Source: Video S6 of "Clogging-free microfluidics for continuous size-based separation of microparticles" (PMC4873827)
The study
The authors built a chip with crossing channels and a diagonal line of micro-pillars as a filter. A piezoelectric actuator on the inlet tube can make the fluid oscillate during filtration. They test it with polystyrene beads and with blood spiked with cancer cells.

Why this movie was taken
It is the retrieval step after filtration of spiked blood. The cells are MDA-MB-231 human breast cancer cells, GFP-tagged and fixed in 70% ethanol, in human blood diluted with PBS. Single optical microscope view; no fluorescence is shown. The row of rounded blocks is the pillars (35 × 25 µm, 7 µm gaps in the cancer-cell chip). For retrieval, buffer enters from the upper, left and right channels, with the lower channel as outlet. A title card comes first and gives buffer flow 1 ml/h × 3 and play speed 0.03 × real time. No clock is printed; the frame interval is not stated. Scale bar 50 µm.

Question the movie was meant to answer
What happens to the cells and other material at the filter when the retrieval flow is applied?

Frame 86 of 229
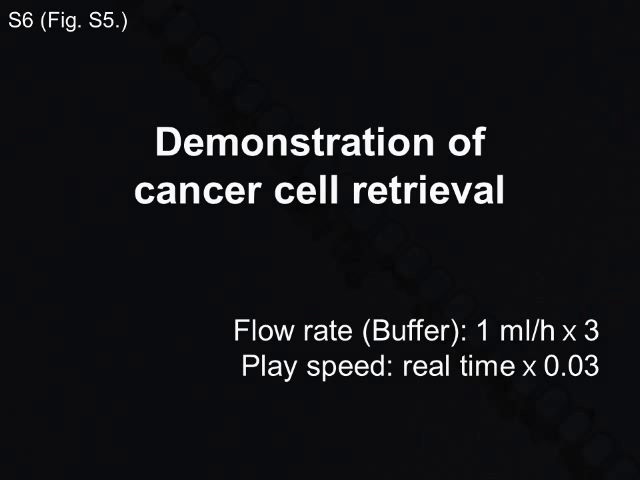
The system is a mixture of cells sorted passively by size and stiffness at a row of pillars. Human red cells are thin, flexible discs about 8 µm across, so they normally slip through 7 µm gaps, and many white cells can squeeze through. MDA-MB-231 cells are larger, typically around 15 µm or more, and should be held back. Ethanol has killed these cancer cells by coagulating their proteins, which probably makes them stiffer than living ones. They cannot crawl, spread or actively grip the pillars, so whatever holds them there is wedging, fluid pressure and passive stickiness, perhaps helped by plasma proteins or cell debris.

Retrieval tests whether that hold is reversible: buffer from the upper, left and right channels should drag retained material off the filter toward the lower outlet. Cells resting lightly should leave first, while wedged or clumped ones may resist.

At present the title card still covers a very faint view of the diagonal filter. Irregular darker patches along the lower-left face of the pillars suggest that material has accumulated there, but cancer cells, blood cells and aggregates cannot be told apart. No release can be judged yet; at 0.03 × real time, one second of playback will cover about 30 ms.

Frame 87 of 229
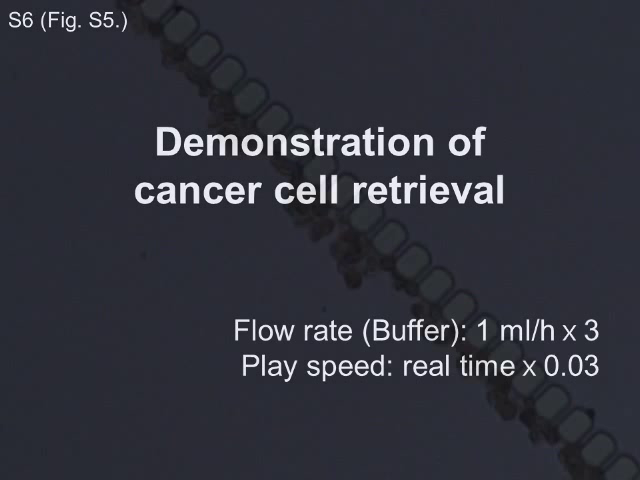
The filter is holding a loaded bed of cells, and nothing has visibly left it yet. The apparent change is only the title card fading, which now resolves the earlier dark patches into rounded bodies packed along the lower-left face of the pillars. Judged against the pillar spacing, many are roughly 10–17 µm across. That fits fixed MDA-MB-231 cells, though large white cells overlap in size and, without the GFP signal, identity stays uncertain.

The opposite face is almost bare, so this one-sided pile probably marks the upstream side during filtration, where flow pressed cells too large or stiff for the gaps against the pillars. In several places the cells are stacked more than one deep. The outer ones are therefore not wedged in gaps but rest on their neighbours, perhaps stuck by coagulated surface protein. If so, buffer coming through the gaps should lift whole clumps as well as single cells.

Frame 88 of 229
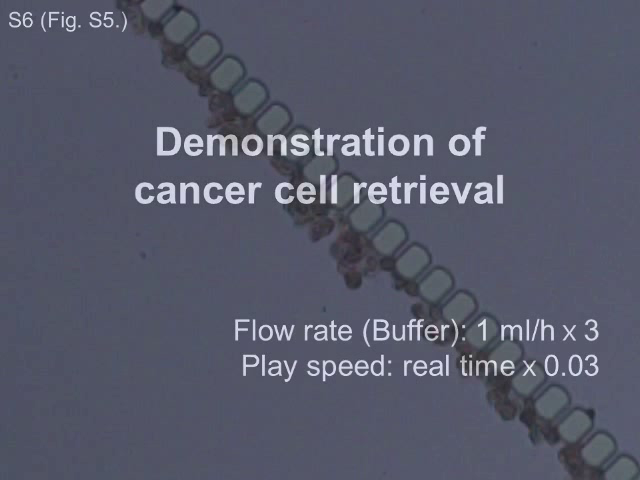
The loaded bed of cells is still intact: as the title card fades further, each cluster keeps its outline and its place against the pillars, and no cell has visibly detached. The largest cluster reaches roughly 30–40 µm out from the pillar face, judged from pillar spacing, with one rounded cell at its tip. That cell is too far out to be held by a gap, so it must be held by contact with its neighbours, which supports the earlier idea of cell-to-cell sticking. Either effective retrieval flow has not yet reached the bed, or these contacts are resisting it; a still image under the fading title would look the same.

The bed is also uneven, with thick clusters separated by thinly covered gaps. Buffer should pass most easily through those open gaps, so drag on the clusters will probably differ from place to place. The clusters' darkness could come from light scattering by ethanol-coagulated protein, from haemoglobin in trapped red cells, or both.

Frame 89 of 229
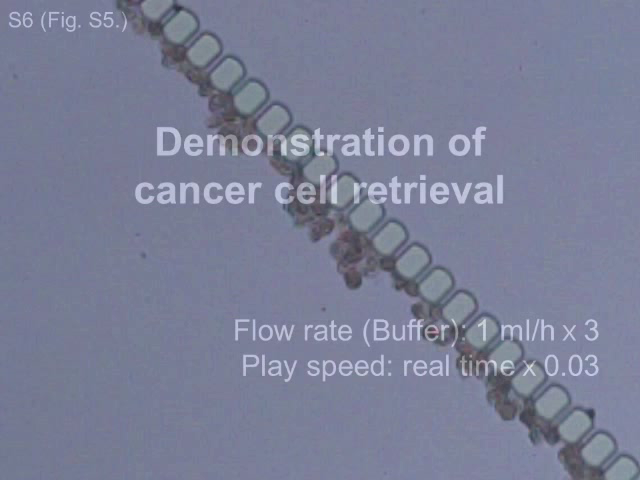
The cells are still held on the filter, with no visible detachment, rolling or cluster deformation as the title fades. The outermost cell of the largest cluster keeps the same contact with its neighbours, so this interval neither strengthens nor weakens the case for sticking. Either the buffer is not yet pulling hard enough, or the picture is still frozen under the title.

The clearer view adds one thing: the open fluid on both sides of the pillars is almost free of cells, apart from a few specks that stay put. Unretained blood cells have therefore probably already passed through or been rinsed away, leaving mainly what the pillars and neighbouring cells hold. The clusters also look mixed, with dense rounded bodies beside paler, less distinct ones. The paler bodies could be other cell types, damaged cells or cells out of focus, so retained material should not all be counted as cancer cells.

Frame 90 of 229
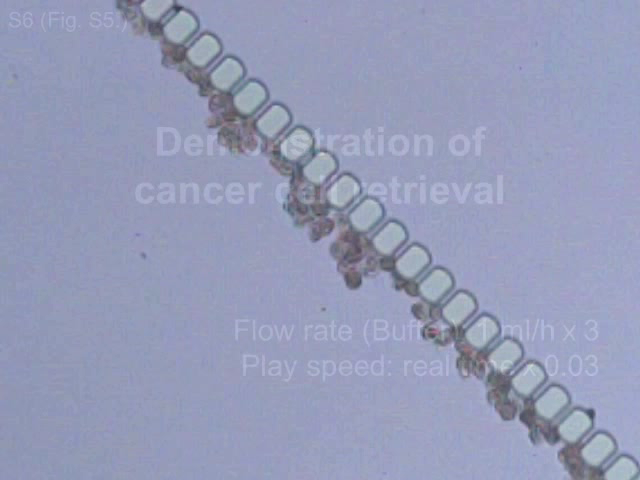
The cells are still held on the filter: every cluster keeps its outline and its contacts while the title fades, so release has not visibly begun. The specks in the open fluid have not moved either, which suggests that the footage is still a held image or that the flow near the filter is negligible. The cells' staying put therefore cannot yet be read as resistance to the buffer.

The clearer view does show how the innermost cells are held. They sit at the mouths of the gaps, and most of the gaps look clear along their length, with no obvious tongue of cell squeezed inside. Living cells under pressure often deform into such openings; these bodies mostly seem to have stopped at the entrance, as expected of large cells stiffened by ethanol. Shallow seating should make retrieval easier, because reversed flow would have to overcome mainly surface stickiness and cell-to-cell contacts rather than deep wedging.

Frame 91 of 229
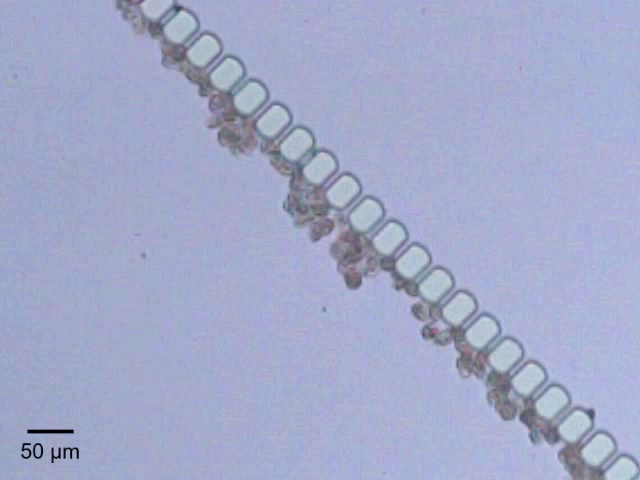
The cells remain seated on the filter: no cluster has shifted, loosened or shed a cell, and the space below them toward the outlet contains no freed cells. The specks are also in place, but they could be fixed to the channel wall or the optics, so they are a weak flow gauge. Effective drag may not have begun, or the opening image may still be held.

With the title gone, the scale bar helps test what kind of cells are held. Many of the better-defined bodies measure about 13–20 µm, well above the width of a red cell and consistent with MDA-MB-231, though large white cells and small clumps could still be included. The bar also corrects my earlier estimate: the largest cluster extends about 40–45 µm from the pillars, some three cell widths. Its outer cells probably rely on neighbour contacts, and by projecting into open fluid they should feel strong drag once buffer moves.

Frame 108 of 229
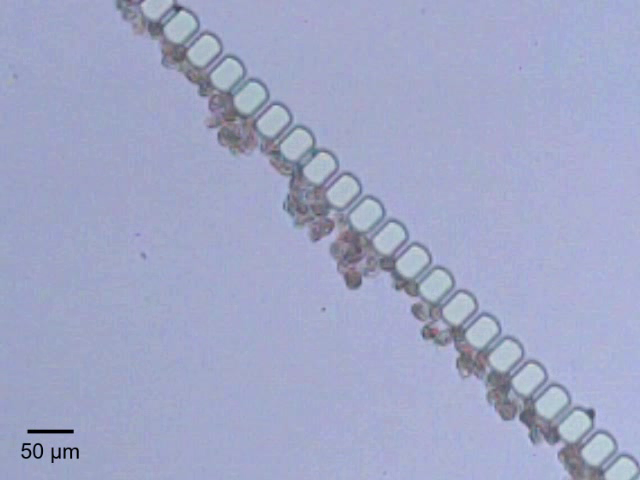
The cells stay locked on the filter throughout this interval: no cluster rocks, stretches or sheds a cell, and even the outermost cell of the largest cluster keeps its contact with its neighbours. This says very little about the hold, because the footage cycles through the same few images every six frames. The stillness is mostly a held opening view and not a test of the cells.

Only about four different images are shown here, covering perhaps 4–7 ms of real time if playback is 25–30 frames per second. In those few milliseconds the buffer may simply not be pulling yet: a pressure change should reach the cells almost at once in a stiff channel, but tubing and soft chip walls can delay the build-up of flow. With no drifting cell to reveal flow, this cannot be separated from adhesion that is resisting drag.

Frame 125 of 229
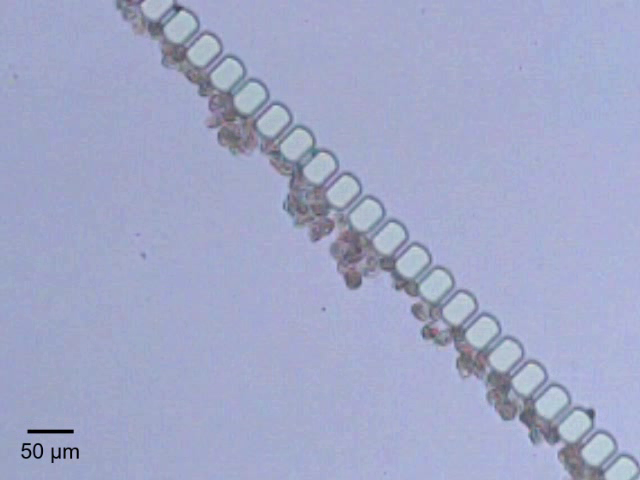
The cells remain held on the filter: none rocks, slides along a pillar or leaves its cluster, and the projecting cell at the tip of the largest cluster keeps its contact with its neighbours.

The movie adds no new evidence here, because the same short cycle of images is still repeating. The cells are therefore not being shown to resist buffer for longer than before. Fixed cells have no motility, and thermal motion would shift a body about 15 µm across by well under a micrometre in a few milliseconds, so without effective flow they should look exactly like this. Only drag could separate them on this time scale. Whether the buffer has not yet built up or every contact is holding cannot be decided from repeated images.

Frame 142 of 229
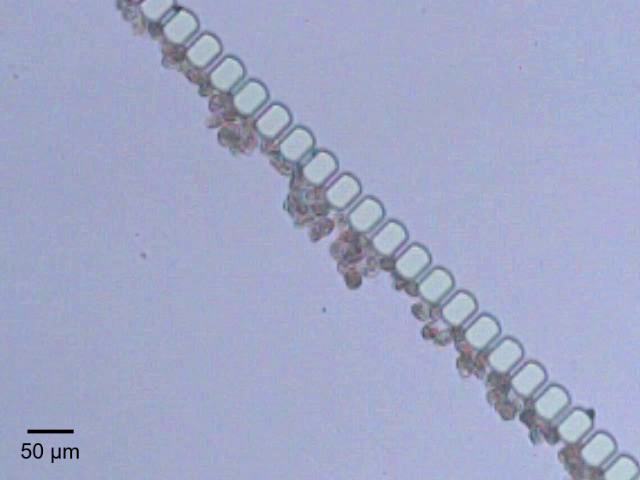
The cells still have not let go: every cluster keeps its outline and contacts, and no freed cell appears between the filter and the outlet. The repeated opening images end about halfway through this interval, around frame 134. The frames after that are fresh, so they give a longer run of new images in which the bed stays put, roughly 8–10 ms if playback is 25–30 frames per second.

The most telling cells are those joined to the bed by only one or two contacts, such as the tip cell of the largest cluster and the small group beside it that touches the bed at a narrow neck. Even if adhesion were strong, steady drag should make such loose attachments swing or stretch a little, and in the fresh frames they do neither. That points to little or no effective flow at the filter rather than cells gripping against it, although stiff, protein-coagulated contacts could hide a small load. How reversible the capture is therefore remains untested.

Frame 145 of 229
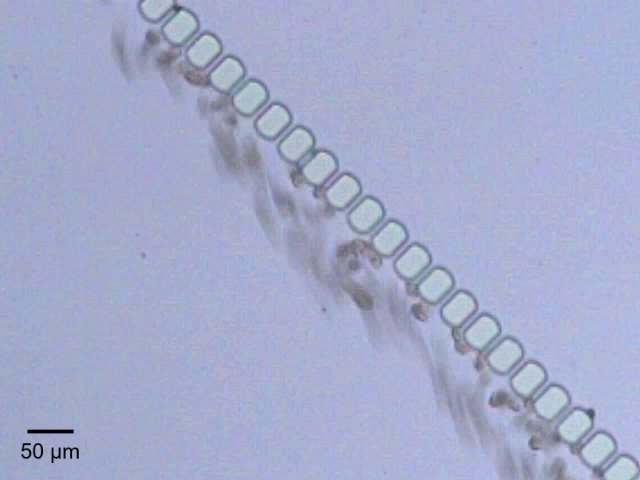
The retrieval flow has now reached the filter and is breaking up the bed, so the capture is at least partly reversible. Many stacked outer cells loosen early: the tip cell of the largest cluster separates from its neighbours and a small pair beside the bed pulls apart. Some cells against the pillars leave just as early, and at one gap the inner cell goes while its outer neighbour stays. Then whole deposits leave, smearing into streaks tens of micrometres long that curve away from the pillars toward the outlet. This takes about 3–4 ms on the earlier playback assumption and speeds up from step to step, so only drag, probably still rising, can explain it.

The abrupt switch supports negligible flow before, rather than strong adhesion. Because even stacked cells separate readily, their contacts are probably weak, and I overstated cell-to-cell sticking.

Release is uneven. Most of the bed clears, but scattered cells stay at gap mouths and the core of the largest cluster persists, with its tip cell only about 20 µm away. These cells may be wedged, better stuck or sheltered behind pillars; the streaked cells cannot be identified by type.

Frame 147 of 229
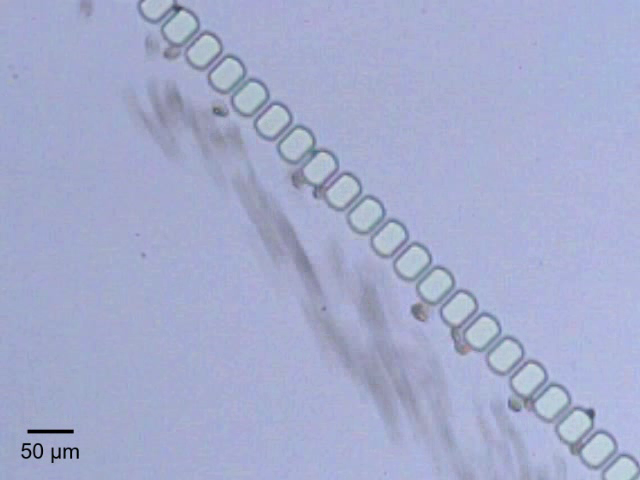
The buffer has now stripped most of the bed from the filter, including the core of the largest cluster. My earlier suggestion that this core might be wedged looks wrong; it was probably only sheltered or slower to yield. The freed cells travel as long, nearly parallel streaks toward the lower outlet, while a clear zone opens between them and the pillars, tens of micrometres wide. Buffer is therefore probably entering through the gaps, pushing cells off the face, with the side inflow steering them downstream.

A minority resist: several single bodies and a pair stay at the same pillars and gap mouths. Where a small clump sat lower on the filter, the outer body has gone and a smaller one remains at the gap. That pattern suggests direct contact with the filter, by wedging or stickiness, holds better than contact between cells. One sharp body lies just clear of the pillars; it may be stuck to, or moving slowly near, the channel floor or ceiling.

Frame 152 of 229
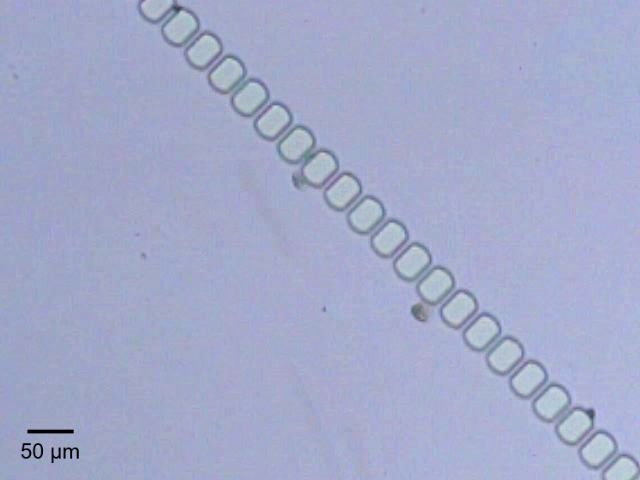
The buffer has almost emptied the filter, and cells that resisted the first surge are now leaving at different moments. The swept-off material shrinks from a dense band to a few faint, longer streaks heading for the lower outlet, as expected when few cells remain to be carried and those move quickly. At the pillars, the pair above mid-filter loses one partner first, then the small clump lower down disappears. The body lying clear of the pillars and another near the lower gaps go last. This staggering probably reflects different strengths of sticking or wedging, or a still-rising flow.

My claim that contact with the filter holds best now looks too simple: the body clear of the pillars outlasted several at gap mouths, so it was probably stuck to the floor or ceiling. Two obvious bodies remain on the loaded face, one apparently joined to its pillar through paler material, perhaps a damaged cell or debris. Retrieval is therefore nearly complete here, but the identity of the recovered cells remains unverified.

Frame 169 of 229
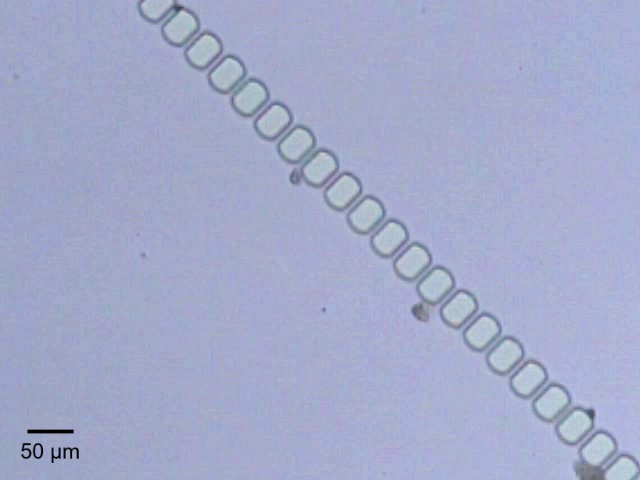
The buffer has carried off nearly all the freed cells, and the two holdouts withstand it for most of this interval. The last faint streaks from the filter leave early. Around frames 158–160 another faint, fast streak comes in from the left channel and curves toward the outlet. If it is one body, it covers more than 200 µm in about two frame steps. Both holdouts keep their places as it passes, so they are resisting real flow and not just sitting in still fluid.

Then, within the last 3–4 ms on the earlier playback assumption, linked changes occur. The upper holdout shifts by about 2 µm away from the outlet and becomes a more compact body about 12 µm across, probably by pivoting on its attachment. The lower holdout tips the same way by about 1–2 µm. A moment later a dark clump, at least 25–30 µm wide and cut off by the edge of the view, comes up from outside the view against the loaded face at the lower end of the filter. Since all three move away from the outlet, and do so over successive frames, a brief reversal of flow is the best explanation; its cause is not shown. Retrieval is therefore nearly complete only for the stretch then in view: cells elsewhere may still be moving or resettling.

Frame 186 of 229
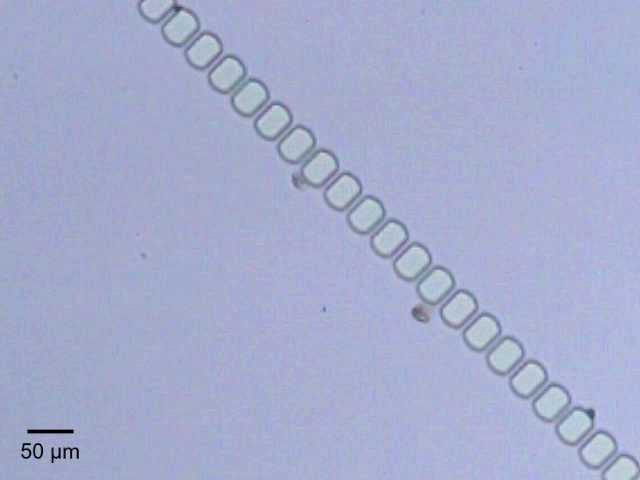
The buffer regains its forward pull, and only firmly attached material is left. The clump at the lower end of the filter slips back toward the outlet and is gone within about 3 ms of starting to move, on the earlier playback assumption, so it was carried in and out and had not stuck. Over the same frames the upper holdout swings back toward its pillar and looks paler and less compact again, and the lower holdout tips back too. Both had therefore pivoted on flexible tethers and lost no obvious material.

The clump and both holdouts reverse together and gradually, which fits a brief backflow followed by recovery better than a break in the footage.

For the next 11–13 ms nothing else moves. Both holdouts stay on, probably bonded by sticky protein, fibrin or debris, since they project from the pillars and are not seated in gaps. Two small dark bodies on the opposite face also stay, perhaps because buffer presses them against the filter.

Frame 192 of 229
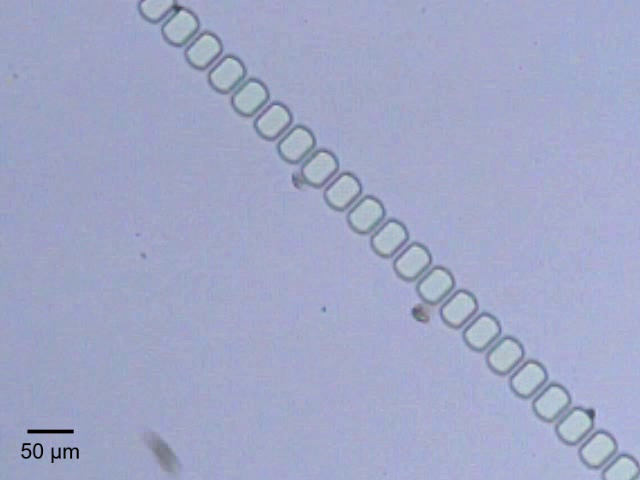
The buffer is still bringing retained material into view from the left channel, so retrieval continues beyond the filter itself. A blurred body enters on the loaded side and moves toward the lower outlet, its path bending progressively downstream. That fits left-hand inflow turning into the outlet stream. It advances only about 50–55 µm per new image, much less than the faint streak that came from the same side earlier, so either the flow is weaker now or this body rides in slower fluid near the floor or ceiling. Its streak is about 60–70 µm long and tilts more steeply than the steps between its positions, so it may be a tumbling, elongated clump, or successive streaks may be different bodies. Single cancer cell, blood cells or aggregate cannot be distinguished.

Its halt for three frames is one image shown three times and not a cell catching on the chip: the body keeps its motion blur throughout. Real times read from frame counts are therefore only approximate.

Both holdouts, and the small bodies on the opposite face, stay attached without visible swinging. With moving material nearby, this is further evidence that they resist real flow.

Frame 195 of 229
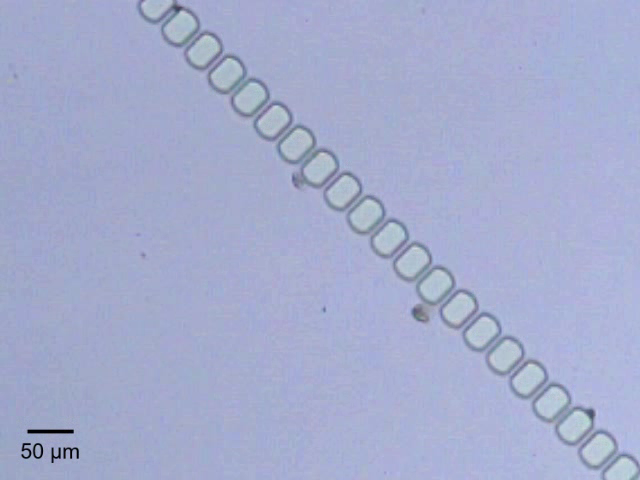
The buffer carries the blurred body out of view toward the lower outlet, leaving only its trailing end visible one frame later and nothing after that. It had never caught and released: its earlier halt was a repeated image.

The trailing end advances roughly 50–60 µm in that single step, nearly the streak's own length and close to its direction. A compact body just under 20 µm across, smeared by the flow, could therefore account for the streak, so my elongated, tumbling clump is no longer needed. That size would suit a large fixed MDA-MB-231 cell, but a large white cell or small aggregate would look the same.

Both holdouts and the small bodies on the opposite face keep their positions and shapes. With no further cells entering, retrieval in this view is probably down to stragglers, plus a few bodies bonded too firmly for this drag.

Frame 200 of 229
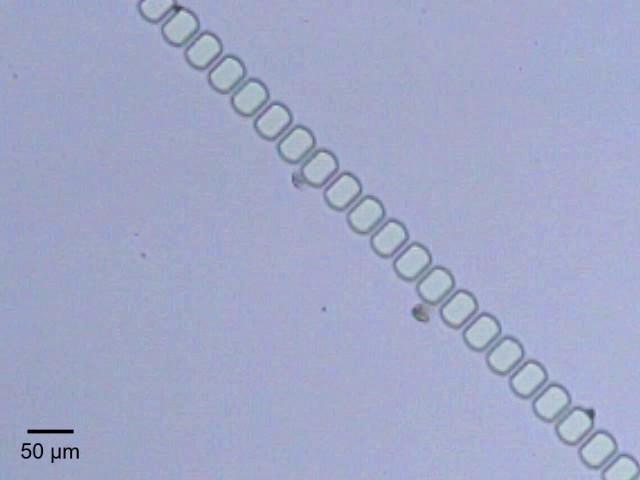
The filter stays in its cleared state: no cell detaches from it or enters the view, and both holdouts and the small bodies on the opposite face keep their positions and shapes. Easily released material therefore seems exhausted here, leaving a residue too firmly attached for this drag. With no drifting cell to show flow, and some images repeated, these few frames add little to the evidence of resistance from when cells were streaming past.

The specks in the open fluid also remain in place. They are the same ones seen before release and sat through a surge that swept away whole clusters, so they are fixed to a channel surface or lie in the optics. Their stillness was therefore no evidence of negligible flow early on, as I suggested at frame 90. The better clue was that the loose clusters did not bend in the fresh frames just before release.

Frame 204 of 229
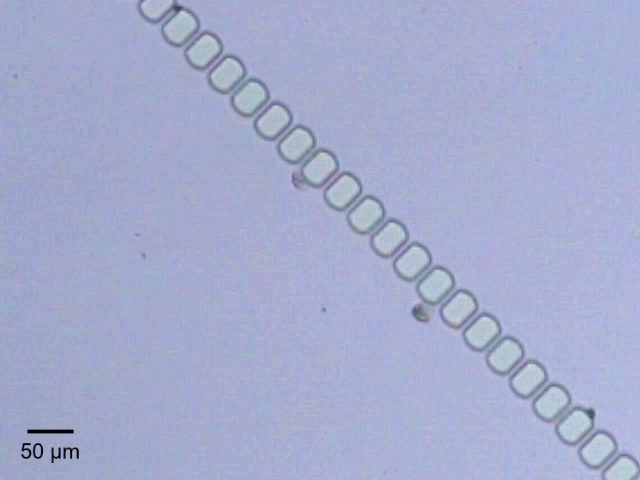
The retained residue does not change over these few frames: no cell detaches or enters the view, and both holdouts and the small bodies on the opposite face keep their positions and shapes. With nothing drifting past to show flow, this adds little to the case for firm attachment.

The cleared filter does show where retention failed to reverse. The gaps in view look open along most of their length, apart from a small dark body at a gap mouth near the upper end of the opposite face, and the holdouts cling to outer pillar faces and corners. The lower one, roughly 15–20 µm across, still seems joined to its pillar through paler material. What remains here is therefore better explained by surface bonding, through coagulated protein, debris or fibrin, than by wedging. The authors themselves suspect fibrin, activated because more than five hours passed between preparing the sample and finishing filtration; the movie cannot confirm it. This fits the shallow seating suggested before release: fixed cells too large or stiff to enter the gaps mostly stopped at the entrances, where reversed flow could lift them off. Thin or transparent residue in the gaps would be missed without a label.

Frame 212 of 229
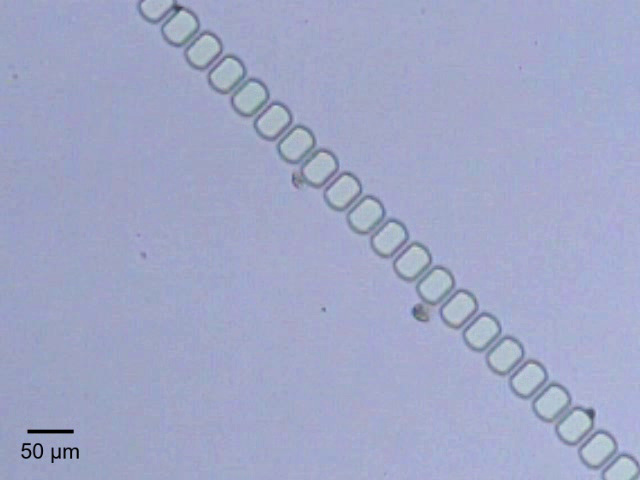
The residue on the filter is unchanged: both holdouts and the small bodies on the opposite face keep their places, and no cell detaches or drifts through. The upper holdout gives a weak hint about the flow. It stays in the paler, less compact posture it returned to after its brief pivot and does not return to the compact one. If that pivot did mark a brief backflow, buffer is probably still pulling forward on it. A tether that simply rests in this posture without flow would look the same, though, so this is not proof that its bond is resisting drag.

One correction to my sizes: the pillars repeat about every 36 µm by the scale bar, but the stated design gives about 32 µm, so my bar-based cell diameters may be roughly 10% too large. The 13–20 µm bodies would then be about 12–18 µm, still compatible with MDA-MB-231 but overlapping more with large white cells.

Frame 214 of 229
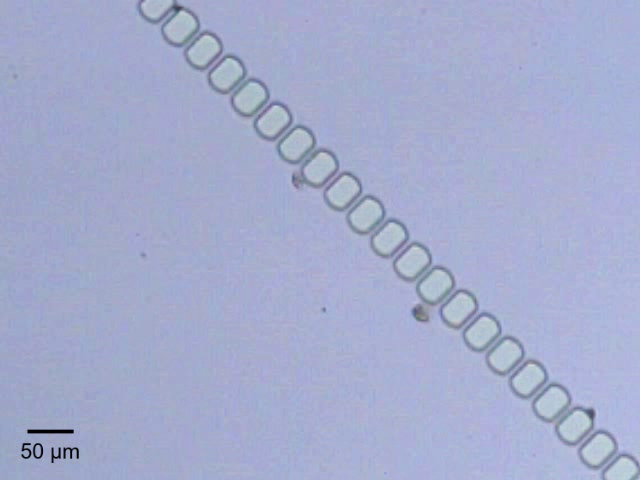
The residue on the filter does not change over these two frame steps: both holdouts keep their place and posture, and no cell detaches or drifts through. So short an interval, with nothing moving to reveal flow, adds no real evidence about how strongly they are bonded.

The two small dark bodies on the opposite face also stay, one near its lower end and one at a gap mouth near its upper end. Both are under about 10 µm across, nearer to red cells, small white cells or debris than to intact MDA-MB-231 cells. They were already there before the bed was released. If buffer is crossing the filter toward the formerly loaded side, it would push such bodies against a pillar or into a gap, so retrieval flow could hold them there rather than free them.

